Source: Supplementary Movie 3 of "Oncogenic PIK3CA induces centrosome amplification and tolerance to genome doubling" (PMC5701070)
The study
The authors made mice in which one copy of Pik3ca, the gene for the PI3K catalytic subunit p110α, can be switched to the H1047R mutant form at its normal locus by adding 4-hydroxytamoxifen (4-OHT), which activates a Flp recombinase. They examine the early effects on cells, including centrosomes and cell division.

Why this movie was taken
It is one of three movies following mutant mouse embryonic fibroblasts (Cent2-GFP; Pik3ca H1047R+neo; Flpe-ERT2) live in culture. The green signal is GFP-tagged centrin2, a centriole component; a centrosome normally contains two centrioles. There is one panel and no second marker for DNA or microtubules. Filming started 48 h after 4-OHT treatment and lasted 30 h at 37 °C on a widefield high-content microscope, with images every 15 min. The file has 20 frames, so it is probably an excerpt; which part of the 30 h it covers is not stated. No clock or scale bar is visible in the two frames supplied.

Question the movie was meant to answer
What happens during and after mitosis in mutant cells that have more than two centrosomes?

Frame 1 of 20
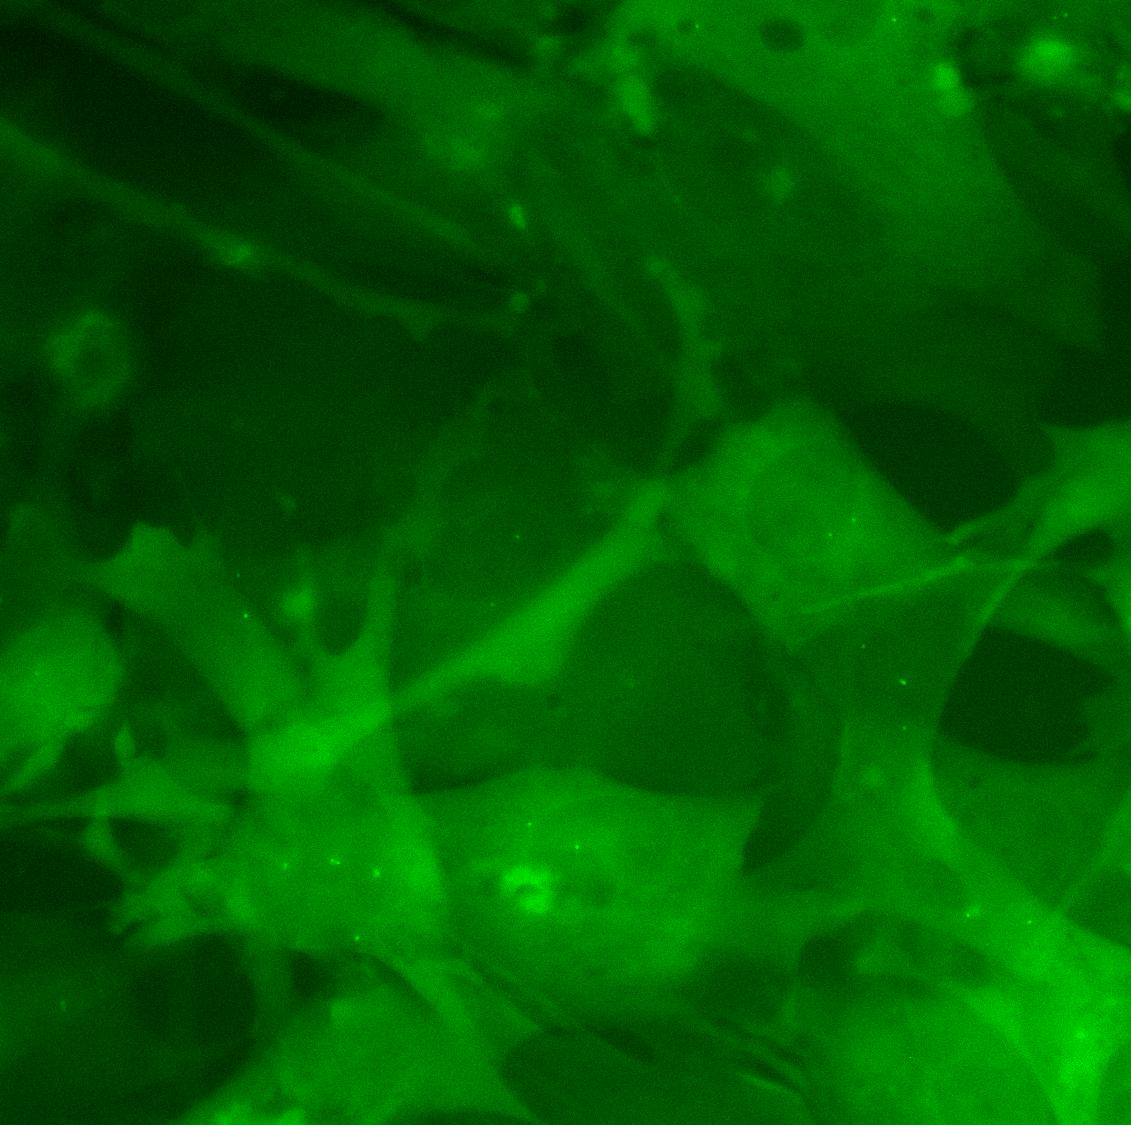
These mouse embryonic fibroblasts carry an inducible Pik3ca H1047R allele, switched on by 4-OHT at least 48 h earlier. The mutant p110α makes PIP3 too readily and so drives AKT signalling. Normally, a fibroblast in G1 has one centrosome with two centrioles, duplicates it once in S phase, and enters mitosis with two centrosomes that organise the two spindle poles. Surplus centrosomes can pull a spindle into several poles, or can be clustered into two, and the experiment asks which fate follows and what daughters result.

Most cells here are in interphase, spread flat with long, overlapping processes. Centrin2-GFP marks centrioles as sharp points, while its soluble pool fills the cytoplasm and outlines the cell bodies. The cell with a visible oval nucleus carries two separate points beside it, compatible with a normal count. In the crowded cluster at lower left, about three or four points lie spread over one broad area, at least one of them elongated like a centriole pair. That could be a cell with extra centrosomes, but the cells overlap, so the points may have different owners. The rounded cell at the left edge may be entering mitosis or just loosely attached; without a DNA marker, I cannot tell.

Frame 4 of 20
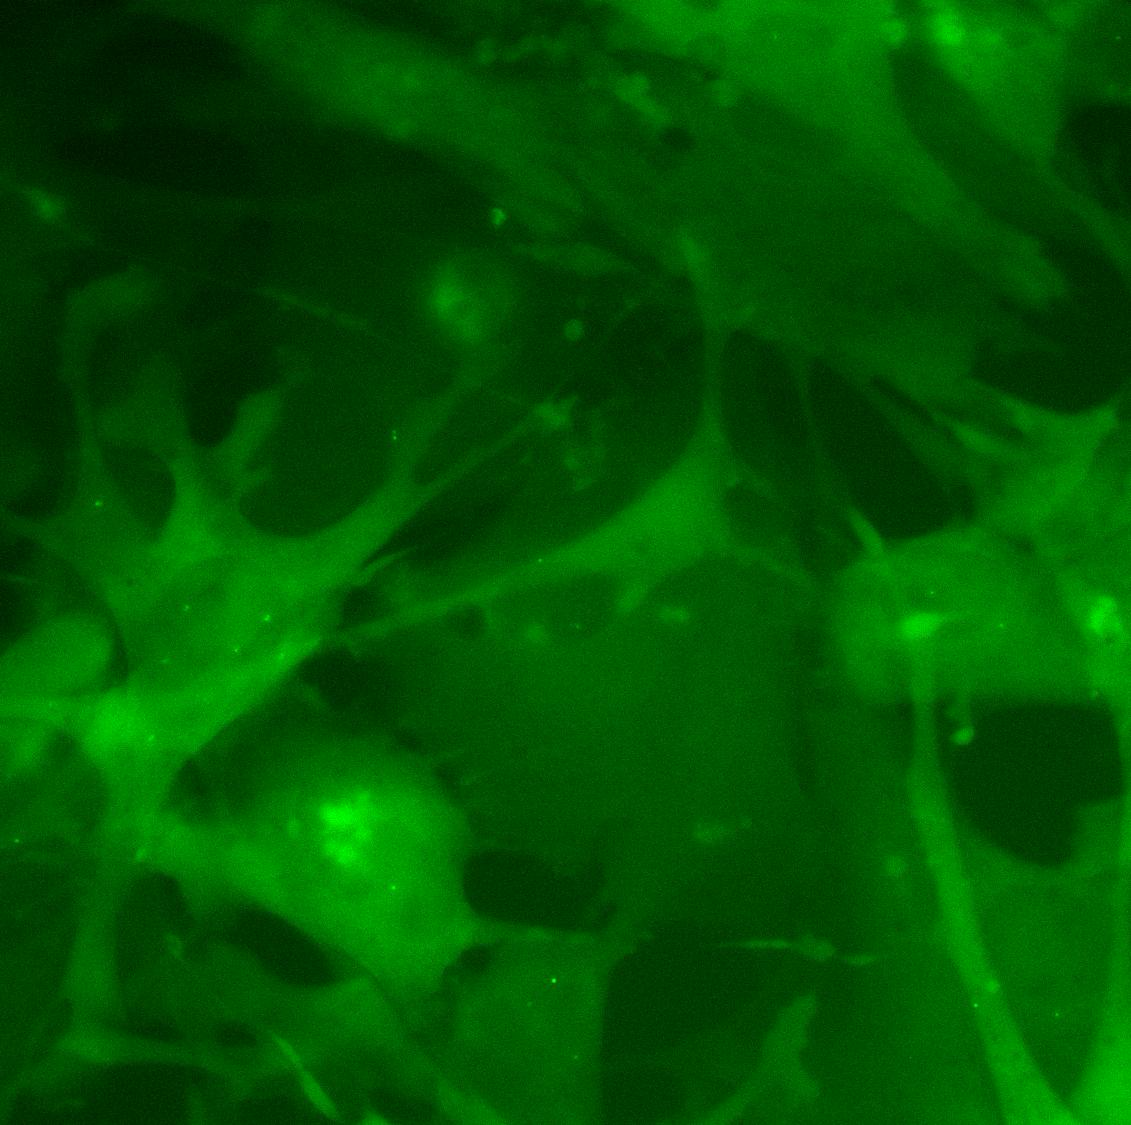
The fibroblast in the crowded cluster now looks like a real carrier of surplus centrioles. As its body migrates and sends out new branching arms, about five centrin2 points travel with it, drawing together midway and then spreading again. Points belonging to several overlapping cells would probably have drifted apart, so one owner is more likely, though centrioles and whole centrosomes cannot be told apart here. The cell stays flat and spread, so this looks like interphase, with microtubules and motors probably shifting the centrosomes around the nucleus.

Its neighbour pulls in its edges and becomes compact around a coarse, bright perinuclear cluster, more likely vesicles or aggregated protein than centrioles.

The cell whose nucleus was visible has also become more compact, and its two points lie farther apart. That could be centrosome separation before mitosis, or simply movement. No spindle or division is evident yet. The rounded cell at the edge has not visibly divided either, which weakens the idea that it was entering mitosis.

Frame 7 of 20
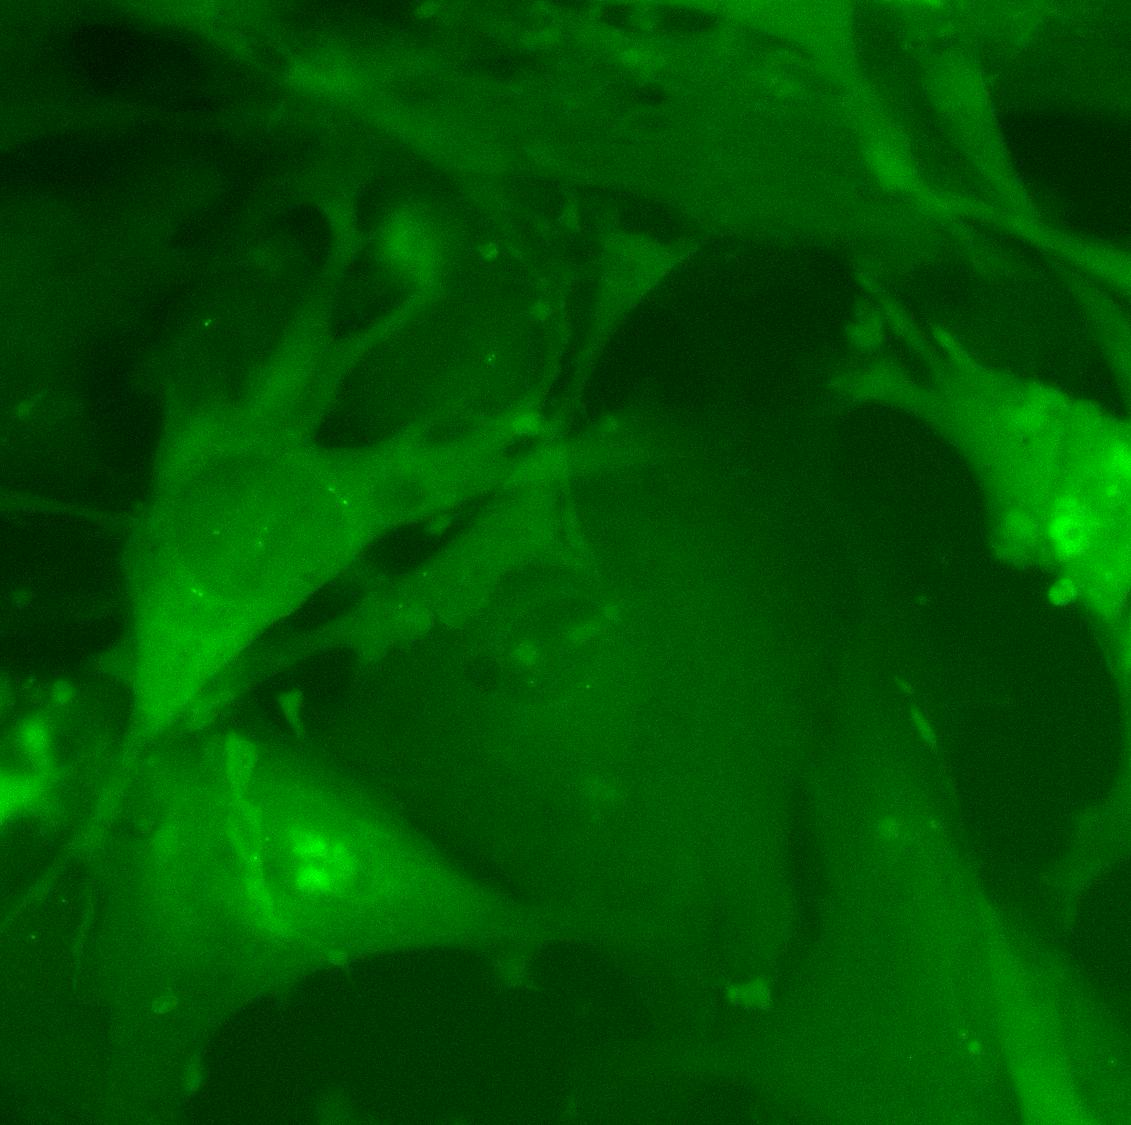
The fibroblast with surplus centrioles now reveals a single large nucleus, with six or seven centrin2 points sorting into groups around and over it. They first gather mostly over one side of the nucleus, with one point apart on the opposite side, then spread until a close pair or short row sits at each of two opposite margins and two or three points lie between. Even a G2 cell should hold only four centrioles, so this strengthens the case for extra ones. The close pairs suggest whole centrosomes, each with two centrioles.

The nuclear outline persists, so the envelope is probably intact and no spindle has formed. The cell also withdraws several arms and becomes more compact. Motors pushing centrosomes apart along the envelope before mitosis would fit, but so would interphase wandering.

The neighbour with the coarse perinuclear cluster spreads out again, so its earlier compaction was migration-like contraction rather than mitotic rounding.

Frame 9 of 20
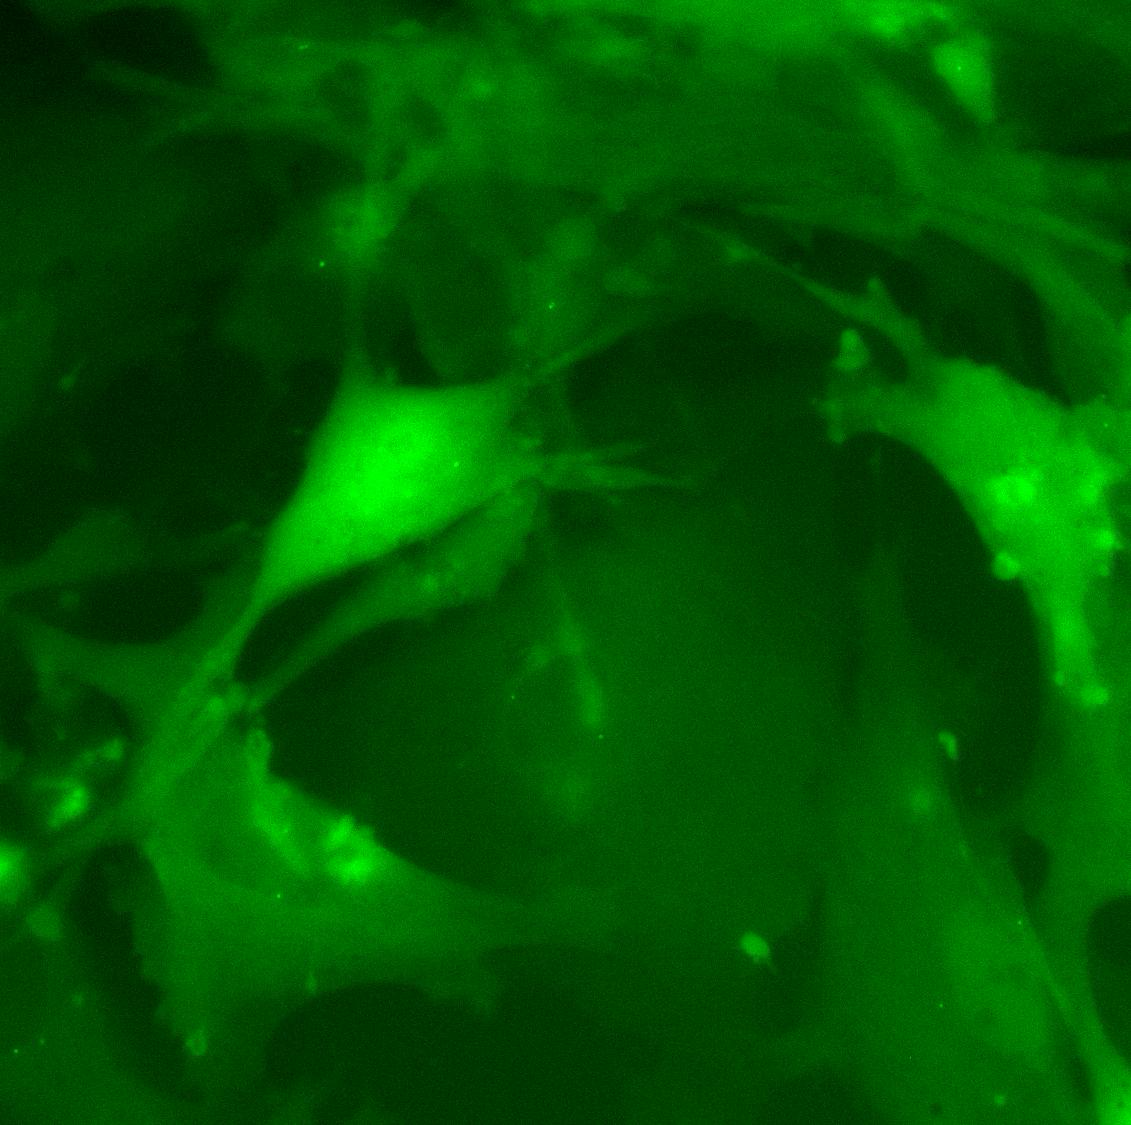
The fibroblast with surplus centrioles probably enters mitosis here. It first keeps a flat body and an outlined nucleus, with about seven centrin2 points around that nucleus: a short row on one side and looser points along other margins. By the next image it has drawn into a compact, thick body held by thin tethers to its old attachment sites, as expected when CDK1 activity dismantles focal adhesions and RhoA-driven myosin stiffens the cortex.

The nuclear outline has gone, and the cell's centre is now its brightest part. Envelope breakdown letting soluble centrin2-GFP into the nuclear region would explain this, but so would blur from a thicker cell. Migratory contraction, as in its neighbour earlier, is less likely but not excluded.

Only one point remains distinct; the others are probably out of focus or swamped by cytoplasmic signal, not lost. Earlier centrosome spreading now looks more like preparation for mitosis, though whether they will cluster or form several poles cannot yet be read.

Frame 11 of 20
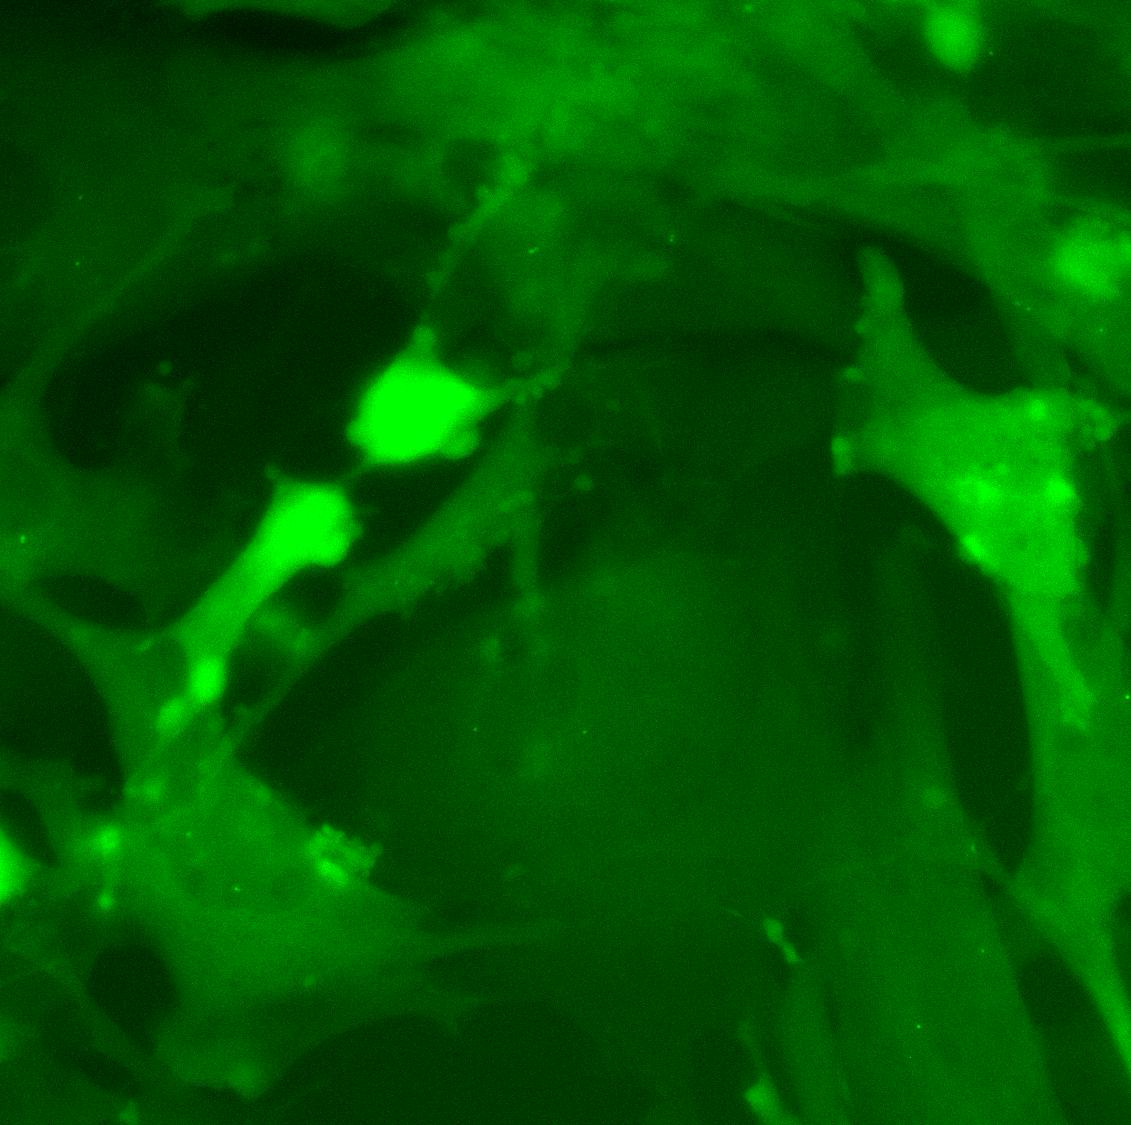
The fibroblast with surplus centrioles completes mitosis and splits in two, confirming that its earlier compaction was mitotic entry. It first becomes a nearly spherical, intensely bright body on beaded retraction fibres, which keep it tied to its old footprint. By the current frame, two bodies lie in line, joined by a narrow bridge where the actomyosin ring has probably constricted the cell around midzone microtubules; final abscission is not shown.

Both daughters bleb as the cortex relaxes. One remains compact, while the other already elongates along the old tether path, with swellings that are probably cytoplasm refilling it.

Two daughters on one axis favour a final bipolar division, probably with extra centrosomes clustered at two poles, perhaps by the motor HSET. However, the bright cell bodies hide the centrioles, so clustering, a passing multipolar stage, and how the centrioles and chromosomes were shared all remain unseen. Two bodies also do not rule out a multipolar spindle followed by incomplete cleavage.

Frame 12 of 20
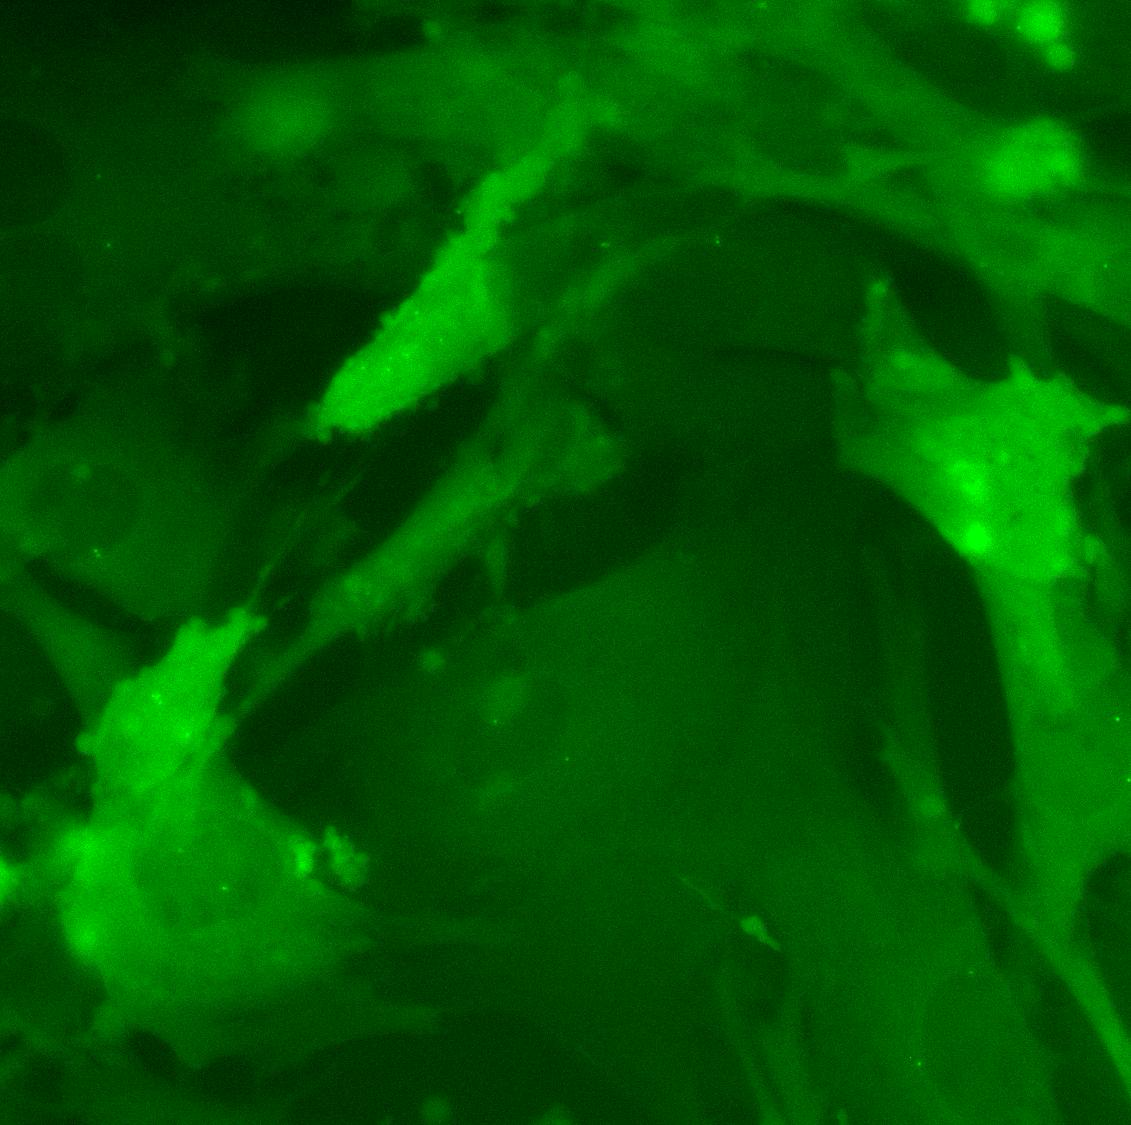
The two daughters leave mitosis, flatten and crawl apart along the division axis, and their centrin2 points become readable again. As CDK1 activity falls, adhesions probably re-form and cortical tension relaxes. Both cells elongate, one along its old tether path and the other onto a neighbour, with ruffled, finely blebbed edges. Thin, broken strands lie between them; these could be a stretched intercellular bridge or trailing retraction fibres, so abscission remains unproven.

The daughter farther from the crowded cluster holds about five scattered points. Its sister holds a tight group of two or three plus a brighter spot nearby. A newborn G1 cell should carry just two centrioles, so at least the first daughter, and probably both, inherited extras, though some points could be vesicles or aggregates.

No third daughter appears, which strengthens the case for a two-way division that passes surplus centrioles on, perhaps unevenly. Whether the spindle was briefly multipolar, and whether chromosomes segregated correctly, remains unseen.

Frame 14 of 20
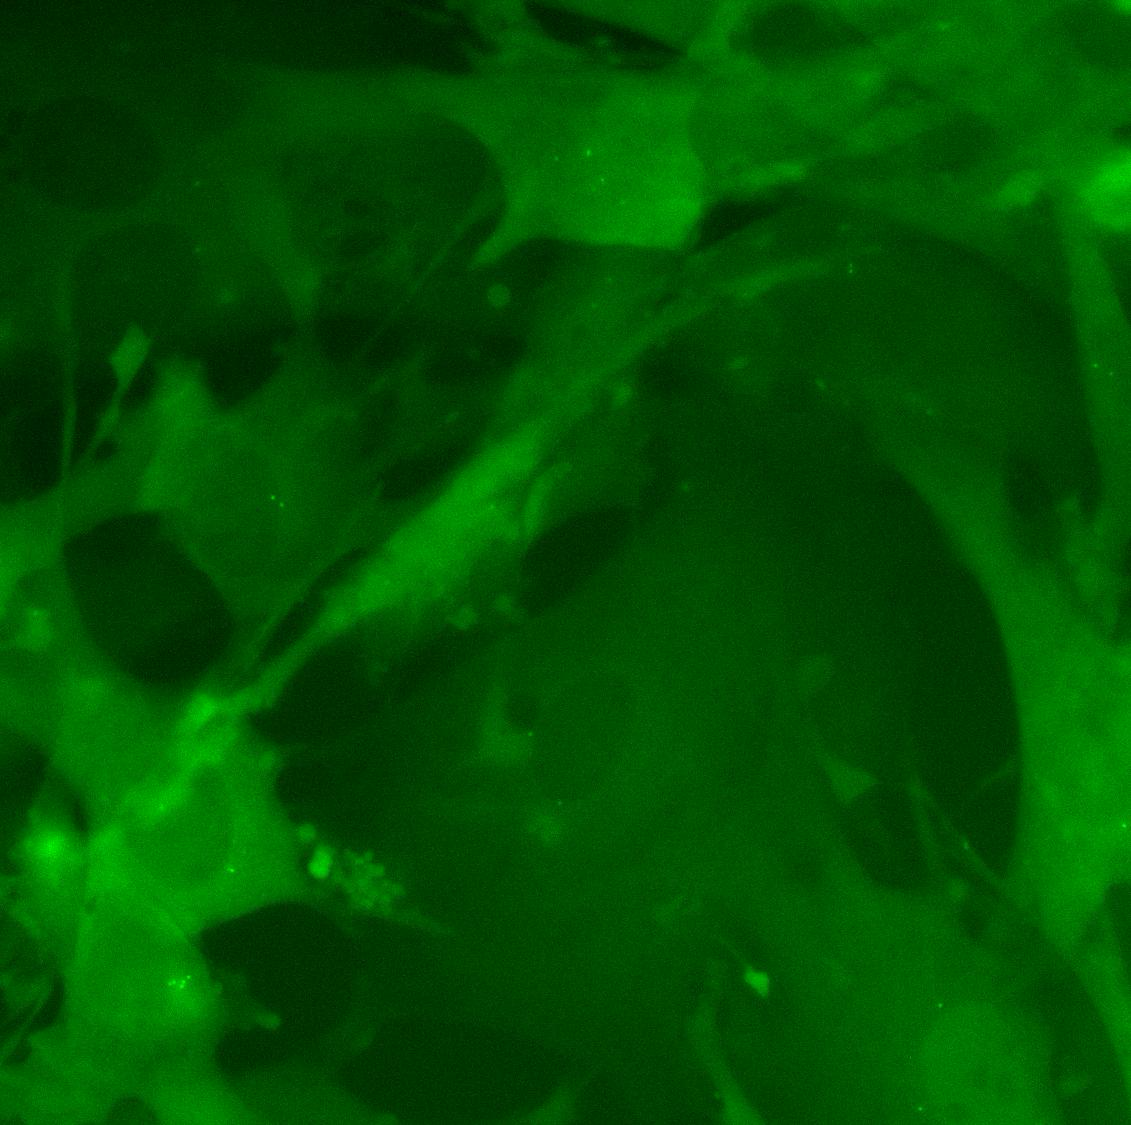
The two daughters complete mitotic exit and spread as interphase cells, probably as integrin adhesions and actin-driven protrusion rebuild their flat shape. The daughter away from the cluster first loses its blebs and becomes smooth and polygonal, then stretches concave edges between new anchor points. Its sister flattens against the crowded neighbour; the cell now just beyond that neighbour is probably this sister, because its tight group of points and a companion can be followed beneath the overlap.

The sister holds a tight group of about four centrin2 points. The other daughter holds about five, looser and dimmer, a count similar to the one just after division, so vesicles are a less likely source. Both daughters therefore probably inherited surplus centrioles, in roughly similar numbers but arranged differently. Tight grouping in the sister would suit one shared microtubule-organising centre, but microtubules are unlabelled.

The crowded neighbour draws its edge away from its coarse bright cluster, which stays behind on the far side of a gap. That material is therefore shed debris or matter lying on the cell, not a perinuclear organelle. Elsewhere, a bright fibroblast with coarse inclusions contracts into a thick, ragged body and then vanishes, perhaps by detachment, death or migration.

